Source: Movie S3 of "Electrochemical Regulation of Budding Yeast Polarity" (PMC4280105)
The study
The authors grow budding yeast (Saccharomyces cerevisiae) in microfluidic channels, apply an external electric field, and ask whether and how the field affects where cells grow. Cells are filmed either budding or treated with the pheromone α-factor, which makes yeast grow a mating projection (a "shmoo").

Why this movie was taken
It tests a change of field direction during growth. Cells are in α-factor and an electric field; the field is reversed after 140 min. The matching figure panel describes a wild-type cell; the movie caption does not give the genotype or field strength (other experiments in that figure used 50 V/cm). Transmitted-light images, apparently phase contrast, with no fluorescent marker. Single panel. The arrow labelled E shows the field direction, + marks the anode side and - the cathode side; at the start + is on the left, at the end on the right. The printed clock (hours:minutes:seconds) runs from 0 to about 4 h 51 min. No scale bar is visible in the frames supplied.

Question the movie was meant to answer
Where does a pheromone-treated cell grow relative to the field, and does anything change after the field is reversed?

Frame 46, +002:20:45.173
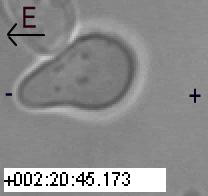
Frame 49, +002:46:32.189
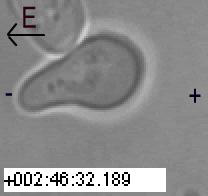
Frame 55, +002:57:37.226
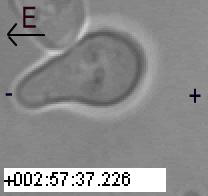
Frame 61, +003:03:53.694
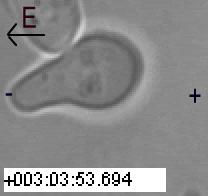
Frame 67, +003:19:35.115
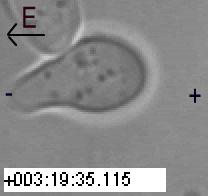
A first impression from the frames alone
Reversal is followed by a second projection at the far end, with an apparent handover of growth from old tip to new. Seen: the first tip keeps extending after the arrow flips (frame 49), while the rear stays round until frame 61. The rear lengthens at 67, tapers at 73 and is a clear projection by 91. The old tip shows no clear gain once the rear grows, and it never bends round. Established: Cdc42 clusters in yeast can compete until one wins. Inference: an established patch resists the flipped field for about 44-59 min, then a rival site takes over the secretory supply. One cell cannot separate field guidance from a built-in successive projection.

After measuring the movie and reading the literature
Flipped field makes yeast grow a second tip
In one filmed pheromone-treated yeast cell, reversing the electric field was followed by a little more growth of the first projection and then, about 45 to 60 minutes after the switch, by a second projection at the opposite end, which the source paper itself reports for this same cell.

The tests that would decide the cause are missing: no pheromone-treated cell was filmed for 5 h without reversal, no polarity marker was filmed here, and only one reversed cell is available. What follows is 1 of 1 cell.

A yeast cell held in mating pheromone and an electric field grew its first projection toward the anode. After reversal the movie shows what the first reader saw. The file holds only 16 real exposures, and the cell drifts, so I aligned frames on old neck and flank wall. The first tip lengthened by a further 9-13 px between 141 and 184 min, mostly before 166 min. The far end's profile stayed flat until 184 min, although another edge measure creeps by 2-6 px. The far end moved visibly between 184 and 200 min and advanced 39-45 px by 291 min, ending as a tapered projection. The old tip showed no projected gain after 184 min and never bent round.

Handover is likely but less firm than the second tip. From frame 67 the old tip is out of focus, its contrast inverted and overlaid by a printed minus sign. Full-rate hidden growth would need a lift of several micrometres; a small hidden gain is possible. The later elongation rate is 20-40% above the earlier one, so it is similar rather than conserved. Capture of one secretory supply is untested.

Does the 43-59 min delay show that an old patch resists the field? Not by itself: Bem1 caps in shmooing cells that begin without a projection take about 43 min to orient (4 cells). The old tip may also slow before the rear grows, within error.

Could the second tip be built in? Constant-field pheromone movies end by 180 min. Against a need for reversal, 3 of 3 measured Ste4-overexpressing cells lengthen at both ends in a constant field. The position at the new anode still fits the population bias in Fig 1.

The paper reports the main event, a second shmoo at the new anode, with this very cell in Fig 1E; its 185 min panel appears to be the 166.5 min frame. In pheromone gradients, abandoning a misdirected projection for a better one is known (PMC2586657), while Candida hyphae reorient on field reversal (PMC1885950). What is left is the timing of persistence and arrest in one cell: a minor addition that would need marked cells and unreversed controls.

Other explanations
1) Built-in successive projection, field irrelevant or only biasing its position (20-25%). For: at high alpha-factor many cells make second projections without any electric field (PMC2586657); S4 cells change site with no field; S5 cells lengthen at both ends in a constant field. Against: the position is the new anode side. Test needed: unreversed 5 h controls; cannot be run here.
2) First projection arrested for its own reasons, freeing polarity factors, with the field only choosing the next site (about 25%, overlapping with the others). For: tip gain is already small at 166-184 min, before clear rear growth. Against: that slowing is within registration error. Test needed: exposures every 1-2 min; only 16 exist.
3) Both tips keep growing and the old one is hidden by tilt or defocus (15-20% for partial growth, under 5% for full-rate growth). For: contrast inversion at the old tip from frame 67. Against: the large tilt required. Test needed: z-stacks; not available.
4) Artefact of drift, splicing or overlay (under 3% for the second tip). Drift is real but removed by alignment; same neighbour and neck throughout.

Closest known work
Nearest: PMC4280105 (source, opened): the same cell and the same second anodal tip. What is left beyond it is only the persistence and arrest of the old tip and their timing, in 1 cell.
PMC2586657 (opened, passages read): yeast in alpha-factor gradients; above 50 nM, cells with a misaligned first projection 'abandoned' it and formed a better-aligned second one, scored at 6 h; at 5-40 nM projections bent instead. Same: abandonment plus a new tip. Differs: chemical gradient, no switch of direction, no tip-by-tip kinetics.
PMC1885950 (opened, passages read): Candida hyphae reorient when field polarity is reversed. Same: field reversal. Differs: the growing tip turns, toward the cathode, other species.
PMC4728132 (opened, passages read): competition of Cdc42 clusters in budding yeast; supports the principle at initial polarisation, not for an established projection.
PMC10569529 (search abstract only): relocation of the polarity site in mating; simulations, no field.

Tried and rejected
Raw image coordinates for the tips: the cell shifts. Dust spot as a fixed reference: it does not move with the cell. Automatic front-edge rays after frame 61: unreliable where tip contrast vanishes and the overlay sits; profiles used instead. S2 and S6 as no-reversal controls: too short. Marker of handover: none in this movie. Eight of the ten allowed searches were used; none returned a reversed-field budding yeast study other than the source.

